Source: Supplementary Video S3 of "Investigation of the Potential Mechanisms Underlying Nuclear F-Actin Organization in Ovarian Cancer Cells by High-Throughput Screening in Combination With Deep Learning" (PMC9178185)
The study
The authors use a fluorescent probe to look for filamentous actin (F-actin) in the nuclei of cultured human ovarian cancer cells, and screen small-molecule kinase inhibitors to ask which pathways affect it.

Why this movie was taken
It is one of three example time-lapses following the nuclear actin probe in living cells rather than in fixed ones. The cells are SKOV3, a human ovarian cancer line, stably expressing nAc-citrine: an actin-binding chromobody fused to the fluorescent protein citrine and a nuclear localization signal (green). It binds actin in the nucleus; F-actin would appear as bright filamentous signal. No drug treatment is mentioned. Single green channel, one panel, imaged on a high-content screening system every 5 min for about 42 h; played at 10 frames per second. No clock or scale bar is visible in the frames supplied, and the scale is not stated.

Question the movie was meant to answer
How does the nuclear actin signal behave over time in individual living cells?

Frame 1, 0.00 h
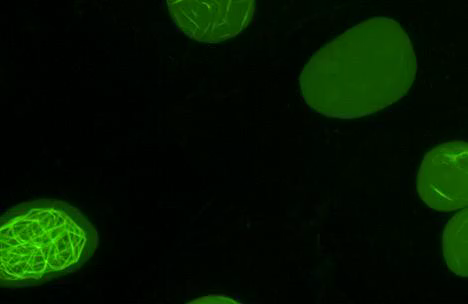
These SKOV3 nuclei are each regulating how much actin stays as monomer and how much assembles into filaments, and the cells start in very different states. In other mammalian cells, importin-9 carries cofilin-bound actin into the nucleus and exportin-6 removes profilin-actin. Formins and other nucleators can build filaments there, while cofilin helps take them apart. Nuclear filaments have been linked to serum signalling through MRTF, DNA repair and nuclear expansion after mitosis. The nAc-citrine chromobody is confined to the nucleus, so the cytoplasm and its stress fibres stay dark. Diffuse signal reports free probe or probe on unpolymerised actin, and threads report F-actin.

The largest nucleus is almost uniform, with little resolvable F-actin. One nucleus carries several short, scattered filaments and another a few bright bundles, whereas one holds a dense meshwork of long, crossing bundles. That meshwork stops short of a smooth, dim outer zone, probably nucleoplasm whose probe has been drawn onto filaments, though a cytoplasmic rim cannot be excluded. The differences among untreated neighbours could reflect cell-cycle stage, stress or probe level, since actin binders can themselves stabilise filaments. Following individual nuclei will test whether these states are stable or interconvert.

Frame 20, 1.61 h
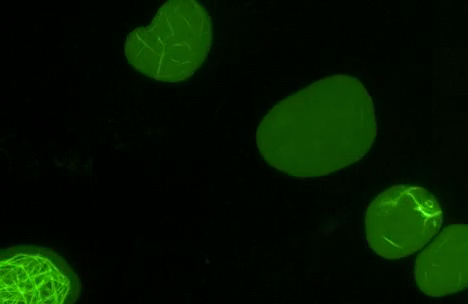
These nuclei hold their individual actin states rather than interconverting over this interval. The meshwork nucleus keeps its thick crossing bundles inside the same dim outer zone, whose identity remains unresolved, and the large nucleus still shows almost no F-actin. In the round nucleus a straight bundle persists alongside a bent, branching one that meets small rings near the nuclear edge. The rings may wrap a nuclear body or envelope infolding. Such persistence suggests crosslinked, slowly disassembling bundles, perhaps further stabilised by the probe, although subunits could still exchange unseen.

The thinner filaments in the upper nucleus rearrange more, ending as a forked strand and scattered short rods, so assembly or movement continues there. That nucleus also becomes deeply notched, while the large one briefly dents and recovers. Because the dented nucleus lacks visible filaments, nuclear F-actin is probably not required; cytoskeletal pushing from outside is plausible. The nuclei's largely shared displacement may be field drift, so it is weak evidence for migration.

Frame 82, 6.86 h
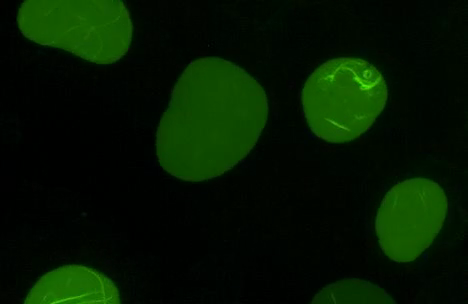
The cells keep their nuclear actin states for five more hours, so the bundles outlast ordinary fast filament turnover. In the round nucleus, the arched bundle, its ring and the straight bundle all persist. From about 2.8 h they swing the same way, the arch by about 25° and the straight bundle by more, hold from 5 to 6 h, and swing back by 6.86 h. The nucleus therefore probably rotates with its actin held in place by crosslinking and attachment to chromatin or the envelope, with some slack in the straight bundle. Turnover is selective: the side branch below the ring fades by about 4 h, leaving faint fragments. The upper nucleus loses its deep notch and again rearranges its thin filaments.

The large nucleus reshapes and dents while still lacking filaments, again favouring outside forces. The meshwork nucleus leaves the field by about 4 h, so its fate is unknown. The nucleus with a few thick bundles that rises into view below is probably the one that has grazed the field's edge since the start. The round nucleus rises past the large one and separates from its neighbour, so drift cannot explain all the displacement and the cells probably migrate.

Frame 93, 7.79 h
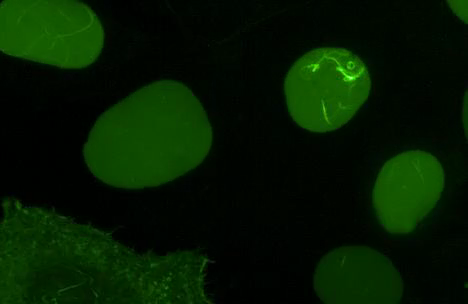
The nucleus with thick bundles has lost its barrier, letting nAc-citrine into the cytoplasm. A faint haze surrounds it from about 7.5 h while the nucleus is still bright. At 7.71 h the probe floods out and the bundles stand out sharply. By 7.79 h the probe labels puncta and fine spikes at the cell's edge, probably cortical actin and filopodia or retraction fibres, and the nuclear area is darker than its surroundings. Such speed suits envelope breakdown at mitotic entry or a large rupture better than regulated export. The cell is still spread; rounding and division would favour mitosis, whereas recovery of nuclear signal would favour repaired rupture. Some filaments remain in the nuclear area, so they outlast the probe's escape by several minutes.

In the round nucleus, the straight bundle swings steeply from about 7.3 h, to nearly 80°, while the arch and ring barely turn, so that bundle can pivot independently. The large nucleus moves away from it and loses its dent, still without clear filaments. The dimmest nucleus, entering from below, holds one short rod, so a low probe level does not by itself hide F-actin.

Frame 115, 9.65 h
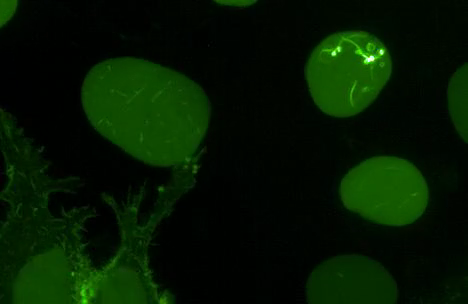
Mitosis now explains the probe's escape: the spread cell retracts from about 8.1 h, leaving retraction fibres, and is compact by 8.7 h. It blebs and cleaves at 9.15–9.31 h while its processes broaden along those tracks, and at 9.65 h two probe-filled nuclei flank a bright, actin-rich cleft. Rebuilt envelopes and NLS-driven import are probably recapturing nAc-citrine, although much remains cytoplasmic. The metaphase and anaphase chromosomes cannot be seen. Transient nuclear F-actin follows mitosis in other cells, but these daughters show no clear filaments yet.

The large nucleus switches to assembly, so its filament-free state was not permanent. Specks appear at about 8 h, the first clear rod at 8.47 h, several by 8.8 h and many by 9.65 h, while its probe brightness stays nearly constant. A change in actin assembly is therefore likelier than a rise in probe. The daughter's process reaches it only at about 9.15 h, so contact is unlikely to be the trigger.

In the round nucleus, the arch's ends condense into bright nodes and a small extra ring appears, suggesting bundling or local assembly. The straight bundle keeps pivoting and bows. The arch's disappearance at 8.72 h is a focus lapse. The dim nucleus keeps its short rod.

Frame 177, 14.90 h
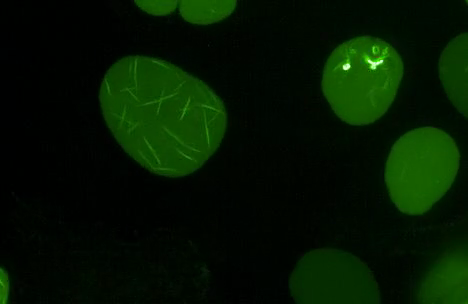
The large nucleus is shifting actin into filaments, while its round neighbour is losing its long bundles, so these states change over hours without synchrony between cells. In the large nucleus, the short filaments present at 9.65 h lengthen steadily into straight, crossing rods. This confirms real assembly rather than a focus effect, probably through elongation and crosslinking or end-to-end joining.

In the round nucleus, the left-hand nodes merge by 12.28 h. The arch between nodes persists to 13.12 h and is mostly gone by 14.06 h, then the pivoting bundle fades. Because the ring and nodes stay sharp, selective disassembly or retraction into nodes is likelier than a focus lapse, although some bundle may have tilted out of plane. The nucleus below also loses most of its thin filaments, and the dim nucleus has lost its single rod when it is next well seen at 11.35 h.

The postmitotic cytoplasm dims almost completely by 11.43 h, consistent with resealed envelopes and nuclear import. The daughter nucleus that stays in view holds only specks at 10.25 h and short filaments by 10.6–10.9 h, about an hour and a half after cleavage, fitting postmitotic assembly reported in other cells.

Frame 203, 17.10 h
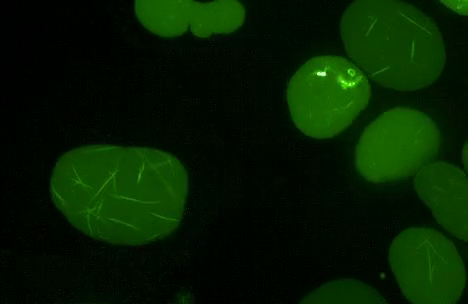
The large nucleus now maintains its filaments rather than adding many more: its rods survive two hours of movement, turning and reshaping. Most turn in the same direction as the nucleus, fastest after 16.34 h, so they are probably held by chromatin, the lamina or one another, unlike the freely pivoting bundle in the round nucleus. A dent in its side at 16.00–16.34 h smooths out by 16.77 h without clearing them. Some rods shift locally and gather into star-like crossings, which suggests crosslinking, though overlap in depth could look similar.

The round nucleus keeps its ring and nodes. Its hooked filament dims after about 16 h and one node looks more fragmented, but the whole nucleus is also blurred at 16.77 h, so a focus change explains this at least as well as disassembly. A neighbour moving into view carries a few straight rods, and another nucleus holds filaments fanning from a point. The strongly lobed nucleus shows no filaments, so lobing neither requires nor reliably triggers visible F-actin. The probable daughter leaves the field, so its outcome is unknown.

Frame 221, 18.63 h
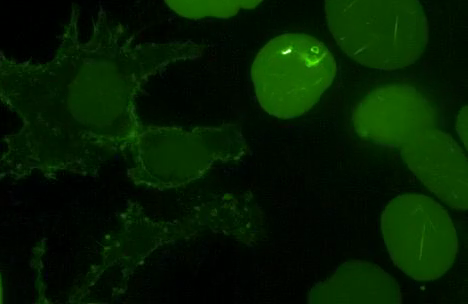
The large nucleus's cell divides. At 17.19 h probe starts to leak while the rods are still sharp. By 17.27 h nAc-citrine has flooded the cytoplasm and labels cortical actin and fine edge spikes, yet faint rods remain in the nuclear area; by 17.36 h every one has gone. Persistent rods can therefore be dismantled or dispersed within about 10 minutes of envelope opening, probably through cytoplasmic disassembly factors and loss of their nuclear anchorage. Nuclear filaments of overexpressed actin have been linked to a mitotic block (PMC4110419); these rods do not stop this cell.

The cell then rounds up by 18.12 h, leaving retraction fibres. By 18.38 h it has split into two daughters, blebbing mainly at their outer sides, where cortical pressure is probably released. At 18.63 h both are respreading around dim, smooth nuclei, consistent with rebuilt envelopes and early import, still without filaments. One daughter pushes a punctate, actin-rich lobe back along the retraction fibres left behind, and by 18.54 h a thin neck joins it to the cell.

The round nucleus keeps its ring and nodes. Its wavy filament is sharp at 17.61 and 18.12 h, so it persists.

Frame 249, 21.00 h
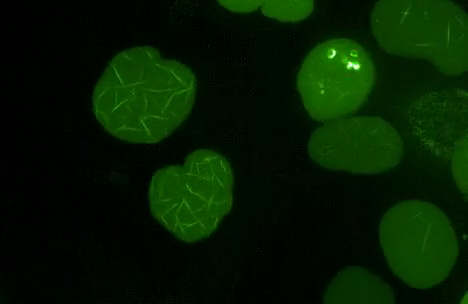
Both daughters rebuild nuclear F-actin as they enter G1, in line with the long-lasting nuclear filaments reported at mitotic exit (PMC6872576). Short filaments appear by 18.88 h, about half an hour after the split, and many rods by 19.39 h. They then lengthen into fewer, straighter, crossing rods, probably by elongation and bundling. Meanwhile the cytoplasm loses most of its nAc-citrine by 19.81 h, as expected of resealed envelopes and NLS-driven import, and the nuclei expand to nearly twice their area. In other cells such actin supports nuclear expansion and chromatin decondensation; here the link is only correlation. The near-synchrony of the sisters suggests a cell-cycle cue. The rods outlast expansion, perhaps partly through probe stabilisation, and both nuclei later become notched.

Between 20.24 and 20.58 h, the out-of-focus nucleus, which earlier lay below the round one, gives way to a speckled patch, probably envelope breakdown at mitotic entry. As its probe spreads at 20.41 h one filament is visible in it, and none at 20.49 h.

In the round nucleus, the band under the ring condenses into compact clumps and the other node opens into a ring, so these long-lived structures still remodel.

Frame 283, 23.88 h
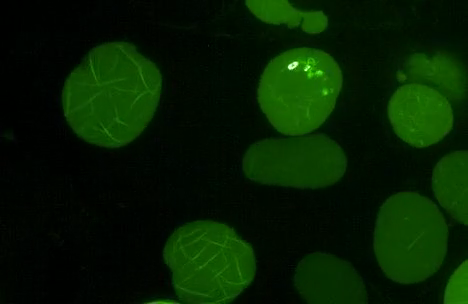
A second cell probably completes mitosis here and begins rebuilding nuclear F-actin. Its speckled, probe-filled body contracts by 21.51 h and goes out of focus, consistent with rounding. From 22.69 h a small, bright nucleus lies nearby, with short filaments clear by 23.37 h, about 40 minutes later; the blurred, lobed body beside it may be its sister. The split itself is not visible, so their parentage is inferred.

The earlier daughters keep their rods about five hours after dividing, although their notches smooth out and further expansion is slight. Actin therefore need not be tied to active expansion or notching; crosslinking, and perhaps the probe, probably preserves it.

The round nucleus redistributes actin: its lower node breaks into fine strands by about 22 h, the clumps beneath the ring loosen, and a new cluster gathers near the opposite edge from a curved strand seen at 21.51 h. These long-lived structures probably exchange material locally. Meanwhile the oval nucleus's single rod persists but turns and looks shorter, through disassembly or tilting.

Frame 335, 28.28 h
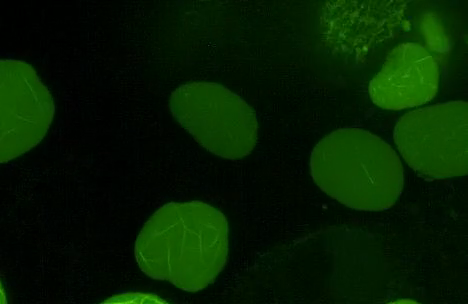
Several long-lived actin states are ending. The round nucleus shrinks and notches but keeps its rings until 27.10 h; they blur at 26.2–26.9 h only because that side leaves focus. One small clump remains at 27.27 h and is barely visible by 27.86 h. Probe then leaks at 28.11 h, and at 28.20 h it fills a spread, spiky cell with one short bright remnant in the nuclear area. The round nucleus's cell has therefore opened its envelope, and its actin was mostly dismantled in the hour before. The meshy, speckled body at 28.28 h is probably this cell contracting.

The lobed nucleus bends into a crescent around a large dark inclusion and gains bright straight bundles by 25.7 h. It then collapses into a compact blob, and hollow vesicles remain by 27.4 h. That fits cell death better than division, though neither is certain.

At 28.28 h probe from the dim, filament-free nucleus spreads through its cell, probably as mitosis begins, so nuclear filaments are not required beforehand.

The earlier daughters' rods thin and become sparser about ten hours after division, suggesting slow G1 disassembly. The small nucleus instead matures from short filaments into fewer, longer rods; its blurred neighbour stays lobed and blebbed, weakening the sister interpretation. The oval nucleus's rod looks long again at 26.08 h, so its earlier shortening was probably tilting.

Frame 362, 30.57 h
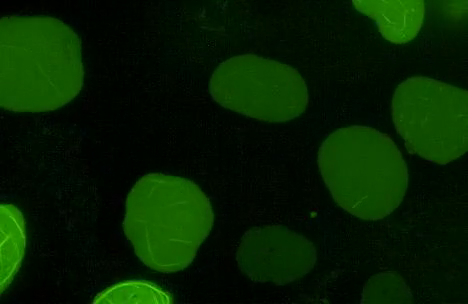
The dim, filament-free cell completes mitosis, confirming that visible nuclear F-actin is not needed to divide. Its released probe labels a spread, punctate margin at 28.62 h and a speckled ring around a dark centre at 29.04 h, probably the basal cortex and retraction fibres beneath a rounded cell. It cleaves at about 29.5 h, leaving a bright actin-rich cleft. By 29.81 h two small nuclei have formed, and the better-seen one expands while the surrounding speckle clears by 30.57 h, as expected of resealed envelopes and nuclear import. Neither daughter shows clear filaments yet, which could be timing or, given the weak signal, too little probe.

The oval nucleus's single rod swings by roughly 70°, more than its outline turns, and ends near the edge: it is loosely tethered, or the interior turns inside a deforming outline. In the notched nucleus, which is one of the two sisters born at 18.38 h, the joined filaments become separate rods, suggesting that crosslinks or overlaps are lost. Its sister keeps only a few thin rods. The bright nuclei at the field's edge keep thick bundles curving along their rims. The meshy body slides out of the field by about 28.6 h, so whether that cell divides is unresolved.

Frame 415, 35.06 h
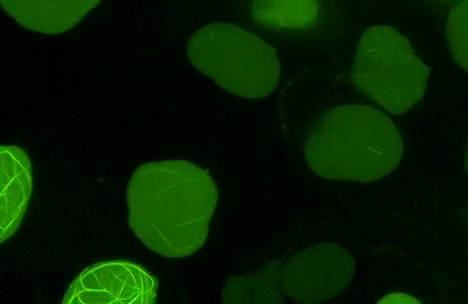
Two sister nuclei now part ways. Both rebuilt rods within an hour of their 18.38 h division, but by 32.5 h one is almost diffuse, with no clear rods, while the notched sister keeps several long ones, at similar probe brightness and while changing shape. Filament loss in G1 is therefore set nucleus by nucleus, not simply by age or probe level.

The low-probe daughters show that visible filaments do not necessarily return after division. About five hours after mitosis both still lack clear filaments. Their parent nucleus, about as dim, showed a rod at 7–10 h, so weak assembly is likelier than too little probe to reveal it.

In the oval nucleus, the rod swings about 100°, mostly by 32.85 h, and shifts around the nucleus by a similar angle, while the long axis turns the same way by less; it then largely holds. Angle and position changing together argue that the rod is anchored in a turning interior. It looks forked by 35.06 h, perhaps from splaying or a second filament.

The brightest nuclei keep thick, crossing bundles bent along their rims, consistent with crosslinking and confinement by the envelope, and possibly probe stabilisation. A faint punctate arc beside the oval nucleus at 35.06 h may outline another low-probe mitotic cell, but this is unconfirmed.

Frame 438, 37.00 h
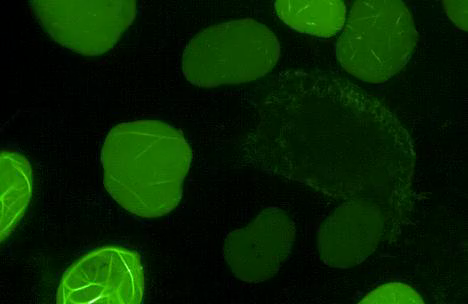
The oval nucleus's cell has opened its nuclear envelope, probably entering mitosis. The nucleus is intact at 36.67 h, a haze surrounds it at 36.75 h, and by 36.84 h nAc-citrine fills a dim, spread cell. At 37.00 h it marks a punctate margin with fine projections, probably cortical actin and adhesions, as in earlier dividing cells. Its long-lived rod is still sharp at 36.75 h and no more than a speck at 36.84 h, so it disassembles or disperses within minutes of the envelope opening. Rounding and division are still needed to exclude a large rupture.

The faint arc seen at 35.06 h fades by 35.73 h without daughters appearing, so it no longer supports a separate mitotic cell.

In the notched nucleus, the long rods tilt together with the nuclear outline at 36.67 h and return by 37.00 h, indicating that they are held to a shared nuclear structure. The upper-right nucleus shows more and clearer rods, consistent with assembly, although changing focus contributes. About seven hours after division, the low-probe daughters still show none.

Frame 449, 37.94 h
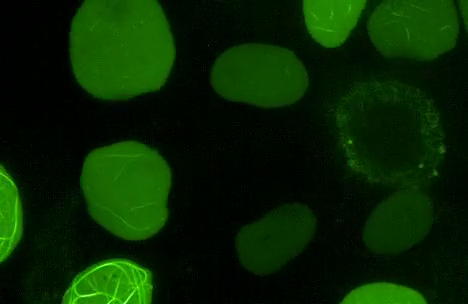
The oval nucleus's cell is rounding up, which now favours mitosis over envelope rupture: its nuclear signal has not returned more than an hour after probe release. Its margin retracts mainly from 37.00 to 37.43 h, drawing the broad, spiky edge into a punctate ring around a dark centre, much like the low-probe cell that later divided. Probably myosin tension and loosened adhesions pull it in, while the ring marks cortical actin and remaining attachments beneath the rounding body. From 37.60 h, bright spots appear on the ring and change position between frames, suggesting short-lived actin patches or small blebs. No division is visible yet.

The notched nucleus keeps its rods, but the lower one, straight at 37.00 h, curves along the nuclear edge by 37.94 h. The bundle is therefore flexible and probably bent by the envelope or its attachments. The notched nucleus's sister, back in view, shows only a few faint short filaments. The brightest nuclei retain their curved bundles. The low-probe daughters remain without clear filaments eight hours after division, although one elongates and smooths its notch, so such reshaping needs no visible nuclear F-actin.

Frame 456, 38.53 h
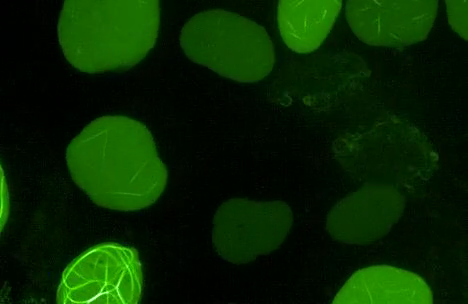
The oval nucleus's cell divides, confirming that its rod disappeared during mitosis. The rounded cell keeps its punctate ring and dark centre until 38.27 h, then changes quickly. Signal spreads across the centre at 38.36 h, a waist forms by 38.44 h, and two separate bodies are visible at 38.53 h, about 1.7 h after probe release. An actomyosin ring probably drives this cleavage, although it is not resolved. Small hollow loops at the daughters' edges are probably blebs, where cortical pressure is released. No probe-filled nuclei are visible yet, as expected before envelope rebuilding and import; the earlier sisters regained filaments about half an hour after splitting.

In the notched nucleus, all four main rods turn the same way, by roughly 30° and mostly after 38.0 h, while its notch deepens. This strengthens the case for a shared anchorage; the lower rod also keeps its bend near the edge. One low-probe nucleus becomes indented, still without clear filaments. The brightest nuclei retain their bundles.

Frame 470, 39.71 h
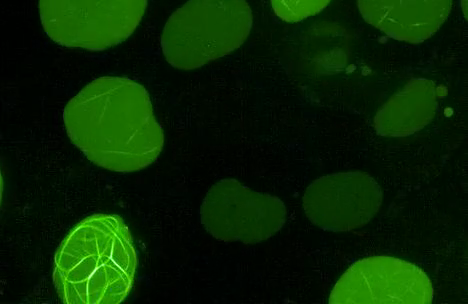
Both daughters are rebuilding nuclear envelopes and importing nAc-citrine. In the better-focused daughter, a faint nucleus is visible by 38.78 h, about 15 minutes after the split. It is irregular at 39.12 h, then brightens and smooths as the cytoplasmic haze thins, while a punctate margin suggests respreading. One small, round, probe-filled body lies beside it by 39.29–39.54 h and two by 39.71 h. The sister shows two blurred bands, which could be lobes of one nucleus around an infolding or separate fragments, and two similar bodies.

The bodies may be micronuclei formed around missegregated chromosomes, because an enclosed nucleus can import NLS-tagged probe. Without a DNA marker, blebs or probe aggregates remain possible. Neither daughter shows clear filaments about 70 minutes after the split. The earlier sisters had rods by that stage, but a daughter of the 9 h division took longer, and weak signal and focus could still hide them.

The notched nucleus keeps all its rods. One low-probe nucleus deepens its indentation while its neighbour rounds, still without filaments.

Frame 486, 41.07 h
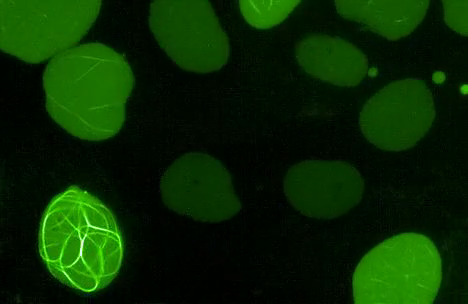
The newly divided cell completes nuclear rebuilding, and both daughters now have a single main nucleus. The better-focused nucleus widens from a narrow shape into a smooth, larger one, mostly by 40.65 h, while its sister changes from blurred lobes to an indented nucleus at 40.39 h and a smooth oval by 41.07 h. Continued import and chromatin decondensation probably drive the expansion. Neither shows clear filaments about 2.5 hours after splitting, although both are now about as bright as the large nucleus was when its rods were plain. Weak probe is therefore a poor explanation, and visible F-actin is not needed for this expansion.

Two round bodies persist beside one daughter and one beside its sister, still sharp and probe-rich, which keeps micronuclei possible but unproven.

In the notched nucleus, all four rods and the notch turn together by roughly 25–35°, now in the opposite direction to the turn at 38.0–38.5 h, supporting shared anchorage in a nucleus that swings back and forth. The brightest nucleus's looping, branching mesh also turns largely as a unit, as crosslinking would predict. One low-probe nucleus replaces its indentation with a pointed tip, without visible filaments.

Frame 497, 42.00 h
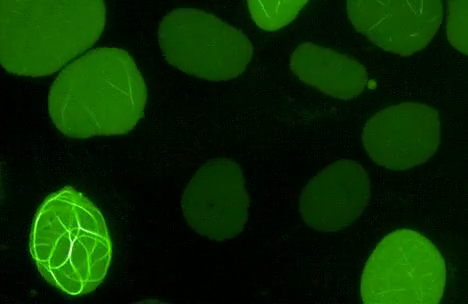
The notched nucleus keeps its rods while it spins, so its F-actin is anchored strongly enough to be carried along. All four rods turn clockwise by roughly 60–70°, mostly after 41.24 h, and the notch moves with them and shallows. This larger turn strengthens the case for a shared anchorage, probably to chromatin, the lamina or one another. Cytoplasmic motors or actin flow coupled through LINC complexes could drive it. The longest rod also bends along the edge and looks shorter by 42.00 h, through tilting or disassembly. Its sister, now lying against it, stays almost diffuse at nearly the same probe brightness, nearly 24 h after they separated. The brightest nucleus retains its mesh of loops and branches.

The recently divided daughters show no clear filaments about 3.5 h after splitting, and the low-probe pair none about 12 h after, though both pairs reshape. One small probe-filled body stays beside its narrowing nucleus. Of the two beside the other daughter, one leaves the field by 41.41 h; the second moves away from the nucleus and leaves by about 41.8 h. This weakens their identification as micronuclei: they may belong to another cell or be shed fragments.

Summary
SKOV3 nuclei shift actin between a diffuse pool and filaments, each on its own schedule. At 0 h neighbours ranged from almost filament-free to densely meshed. The large nucleus built its first rod at 8.47 h and long, crossing rods by 14.90 h at nearly constant probe brightness. Its envelope opened at 17.19–17.27 h, and every resolvable rod had gone by 17.36 h. It had divided by 18.38 h. Both daughters regained filaments from 18.88 h, then diverged: one was almost diffuse by 32.5 h, while the other, the notched nucleus, kept several rods to 42.00 h.

The round nucleus lost its long bundles by about 14 h, kept rings and nodes until 27.10 h, lost most of these within the next hour and opened its envelope at about 28.1 h. Other cells divided around 9, 29 and 38.5 h, and one probably at 20.4–22.7 h. The low-probe and 38.5 h daughters expanded without clear filaments. Polymerisation, crosslinking and cofilin-type disassembly probably set these states, with mitosis resetting them; the movie shows no regulators.

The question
The movie answers this largely, for a few cells. Nuclear actin signal is dynamic but individual: filaments can appear over tens of minutes to hours, persist for many hours while bending or turning with the nucleus, and disappear within about 10 minutes of envelope opening. The best evidence is one family followed throughout: the large nucleus at 0, 8.47, 14.90 and 17.10–17.36 h, then its daughters at 18.88, 23.88, 32.5 and 42.00 h. The round nucleus at 14.90 and 27.10 h shows long-lived structures. Limits are a single focal plane, cells leaving the field, few complete histories and no control for probe effects. Persistence does not measure subunit turnover.

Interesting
1. Filament return after mitosis differs between cells. The 18.38 h sisters regained filaments in half an hour and a 9 h daughter in about an hour and a half, whereas the low-probe pair showed none for 12 h and the 38.5 h pair none for 3.5 h. Probe dose alone does not explain this: the 38.5 h daughters were about as bright as the rod-filled large nucleus, and the low-probe cell's parent nucleus once showed a rod. Nuclear actin probes can still promote polymerisation (PMC10674001), and the heaviest mesh is in the brightest nucleus. I am fairly sure of the difference, but not its cause. Titrate the probe and compare with phalloidin in probe-free cells.

2. Sister nuclei of similar brightness end with different actin, one diffuse and one with rods, more than 13 h after both had rods. The divergence is clear; its cause is unknown. Follow many sister pairs with a cell-cycle reporter.

3. Nuclear bundles differ in anchorage. The notched nucleus's rods turned 60–70° with its notch, mostly after 41.24 h, whereas the round nucleus's bundle pivoted independently from 7.3 h. The motion is fairly certain; the attachment is unknown. Image chromatin and lamin together in 3D, then disrupt LINC complexes or lamin A.

